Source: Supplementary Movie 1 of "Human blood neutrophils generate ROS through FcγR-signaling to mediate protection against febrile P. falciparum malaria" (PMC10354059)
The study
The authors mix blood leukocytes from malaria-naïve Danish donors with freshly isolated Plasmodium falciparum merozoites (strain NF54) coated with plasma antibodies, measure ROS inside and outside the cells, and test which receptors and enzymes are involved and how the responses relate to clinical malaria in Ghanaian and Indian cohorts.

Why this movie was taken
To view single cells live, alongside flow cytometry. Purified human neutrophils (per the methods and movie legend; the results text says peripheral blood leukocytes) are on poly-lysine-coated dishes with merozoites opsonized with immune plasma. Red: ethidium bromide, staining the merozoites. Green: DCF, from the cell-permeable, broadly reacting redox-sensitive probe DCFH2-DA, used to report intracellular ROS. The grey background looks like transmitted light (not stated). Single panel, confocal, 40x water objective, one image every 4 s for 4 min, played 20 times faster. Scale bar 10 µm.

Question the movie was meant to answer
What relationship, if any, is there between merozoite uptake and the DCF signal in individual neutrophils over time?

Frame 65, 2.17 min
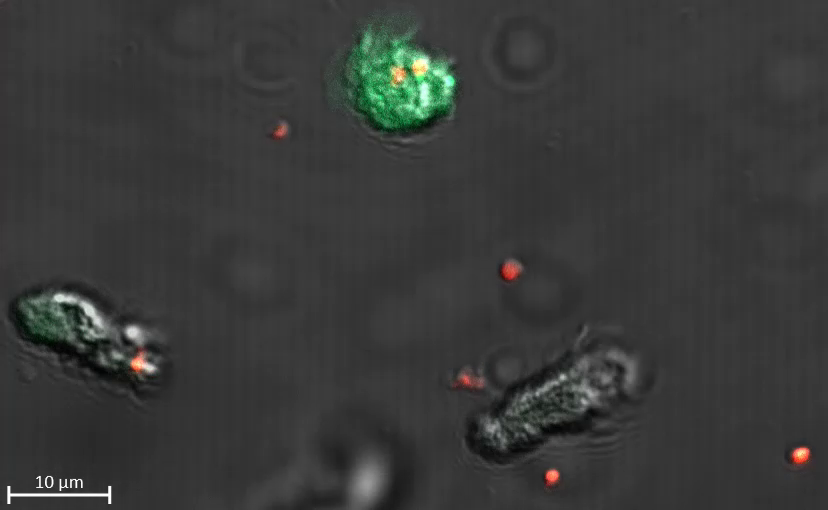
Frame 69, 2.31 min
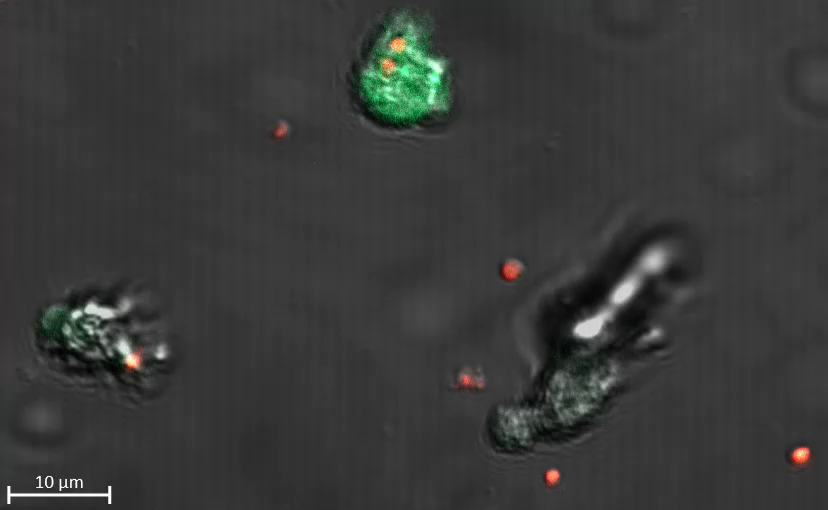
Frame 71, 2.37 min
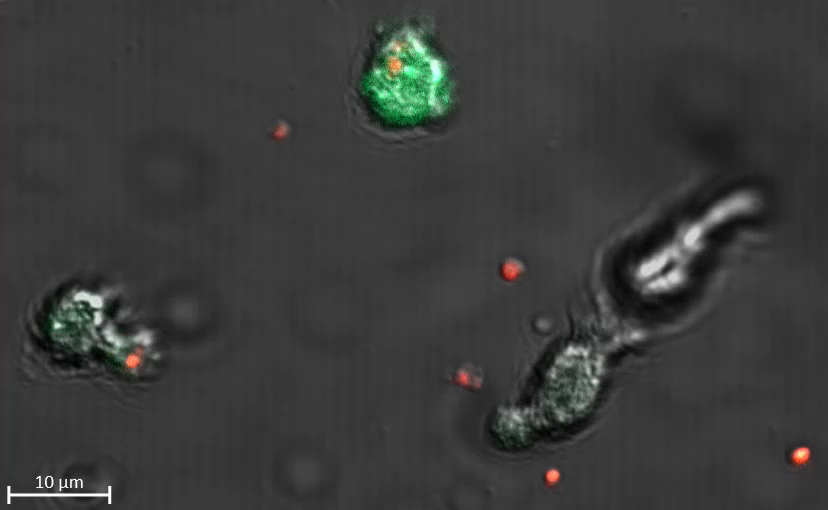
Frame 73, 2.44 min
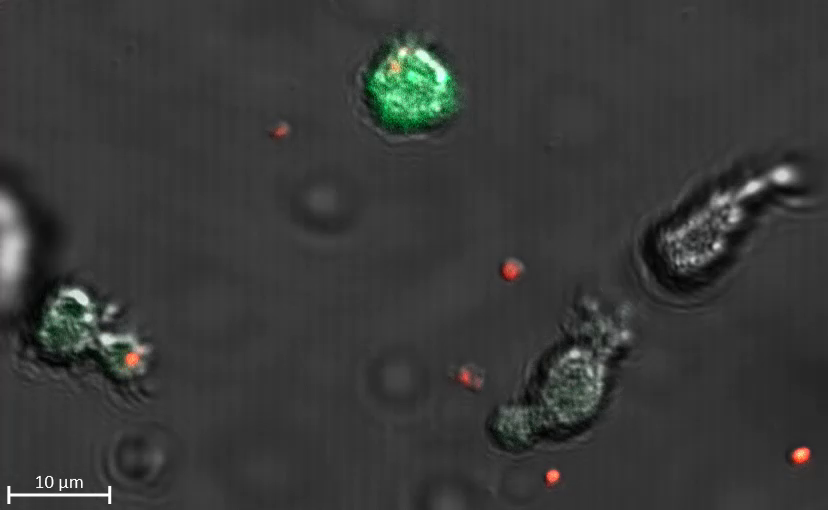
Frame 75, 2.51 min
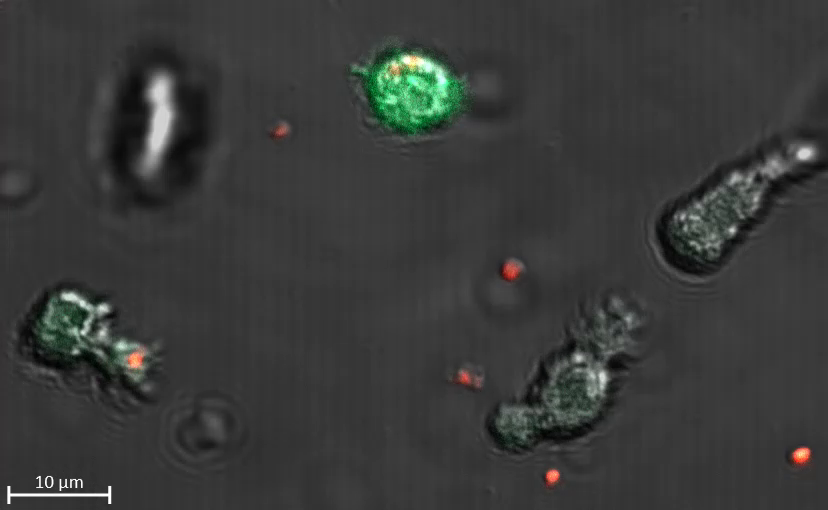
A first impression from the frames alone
Neutrophils without visible cargo gain DCF about as fast, in absolute terms, as parasite carriers. Seen: the fourth cell brightens steadily from about 2.5 to 4.0 min and the third also brightens, though neither encloses a visible merozoite. Over the same interval my notes find similar absolute gains in the two carriers. Known: DCF accumulates and is broadly reactive, and DCFH probes are prone to photo- and autoxidation. Inference: much of the late slope may be independent of parasites (light, adhesion to poly-lysine, soluble immune complexes, peroxide from neighbours), and carriers differ mainly by offset. This is the most direct challenge to reading brightness as an uptake response.

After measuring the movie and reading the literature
Neutrophils without visible parasites also brighten steadily
In one short movie, 2 of 2 neutrophils with no parasite visible inside gained the green oxidation signal in the last minute and a half about as fast as 2 of 2 parasite carriers, although the brightest carrier had risen faster earlier, so brightening alone does not show that a cell has eaten a parasite.

First, what could not be tested: the paper has one movie and no parasite-free, non-immune or light-dose dish, so the cause of the brightening is open. The comparison is two cells against two.

The movie is offered as showing that neutrophils make oxidants after swallowing antibody-coated merozoites. The first reader noticed that two cells with no visible parasite also turn greener. That is in the pixels. I separated green from the grey overlay, removed red and clipped pixels, and followed each cell's brightest interior patch. From 2.55 to 4.0 min the carriers gained 16.2 and 19.7 units per minute, the others 15.2 and 20.3. A larger patch gave 13.7 and 15.8 against 12.8 and 18.0. Internal red was absent in 0 of 28 and 0 of 23 frames counted as positive for the two non-carriers, while the same measure found it in 29 of 29 and 21 of 29 carrier frames.

Several measurements go against a simple "same rate" claim. The best one-minute stretch of the top carrier was 45.9 units per minute, against 23.4 for the other carrier and 17.1 and 21.4 for the non-carriers. Both carriers sped up around an uptake, though the top one also sped up later with no new uptake noted. The bottom non-carrier gained brightness per pixel but no in-plane total, and late on it reached toward outside merozoites. The right-hand cell is the only clean case: sharp, no visible merozoite contact, and rising in both measures.

The cause is inferred. Three of three newcomers start near zero and climb after landing, but landing, focus and laser exposure coincide. Light oxidises this probe without cells, yet two cells under one scan rose at very different rates. Immune complexes can also activate neutrophils.

The source paper plots the endpoint: under immune plasma, neutrophils without detectable parasites carry several times the non-immune DCF, but less than carriers. Its cytochalasin, receptor and oxidase-inhibitor results, and low non-immune signal, favour uptake and the oxidase in suspension assays. They do not test scanned cells stuck to a dish.

Conclusion: the late, absolute-slope observation is confirmed in 2 v 2 cells; the wider reading, that carriers differ mainly by offset, is not supported for the whole movie. What is new is only the single-cell rate, a caution of a known kind for this probe.

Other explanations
All causes are inferred; probabilities are for the main cause of the non-carrier rise.
1. Laser photo-oxidation of the probe (about 30%). For: similar late slopes, near-linear rise. Against as sole cause: under the same scan, 1.2-2.1 min, C1 rose 46 and C2 12 units/min, though probe load may differ. Untested.
2. Adhesion, surface IgG, immune complexes or outside merozoite contact (about 30%). For: 3 of 3 newcomers rise after landing (14, 16, 20 units/min); the paper's neutrophil DCF needs CD16 and largely NOX2. Against: landing coincides with entering focus and in-plane light. Untested.
3. Settling or flattening into the optical slice (about 20%). For: cells out of focus show no green; C3's total does not rise. Against: C4 keeps rising while sharp, in an interior disc.
4. Peroxide from neighbours or bath (about 10%). Against: the cell touching C1 stays at median 0-5 units, but its focus is uncertain.
5. Hidden merozoites (about 10%). Against: 0 of 51 cell-frames with red; not excluded without z-stacks, and the measure missed C2's in 8 of 29.
6. Clipping hides a faster carrier gain late: possible for C1 (6% of its disc clipped at the end), not for C2 (0.2%).

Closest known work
Nearest: PMC10354059 (opened), Fig. 1b. Same cells, probe and opsonized merozoites; parasite-negative neutrophils have raised DCF at a flow endpoint. Left as new: only the single-cell rates over 1.5 min in 2 v 2 attached cells.
PMC4183549 (opened): DCFH2 and DCFH2-DA become fluorescent in light without cells; no neutrophils, different lamp.
PMC9329753 (opened): DCFH2-DA converts without cells; hepatocytes, plate reader.
PMC7979711 (opened): insoluble immune complexes activate unprimed neutrophils including ROS; bulk luminol, no merozoites.
PMC8376957 (opened): neutrophil uptake of merozoites; no DCF time course in the passages found.
PMC5368967 (abstract only): UV gives false-positive dihydrorhodamine signal; different probe.

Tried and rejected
Background drift: 0 in all measured frames. Red bleed-through: masked. Whole-cell mean and integrated green: shape-dependent, but reported because C3's total goes against the claim. Fixed-position merozoite traces missed their targets and are not used; blob detection shows uneven red loss (203→94, 221→189, 181→182), so no uniform bleaching estimate. Early green in C3's search box before 2 min is not C3 and was not used. Dark top-edge cell as a light-only control: focus uncertain. Constant carrier rate over the whole movie: rejected. Searches for single-cell DCF gain in cargo-free neutrophils found no match; not exhaustive.

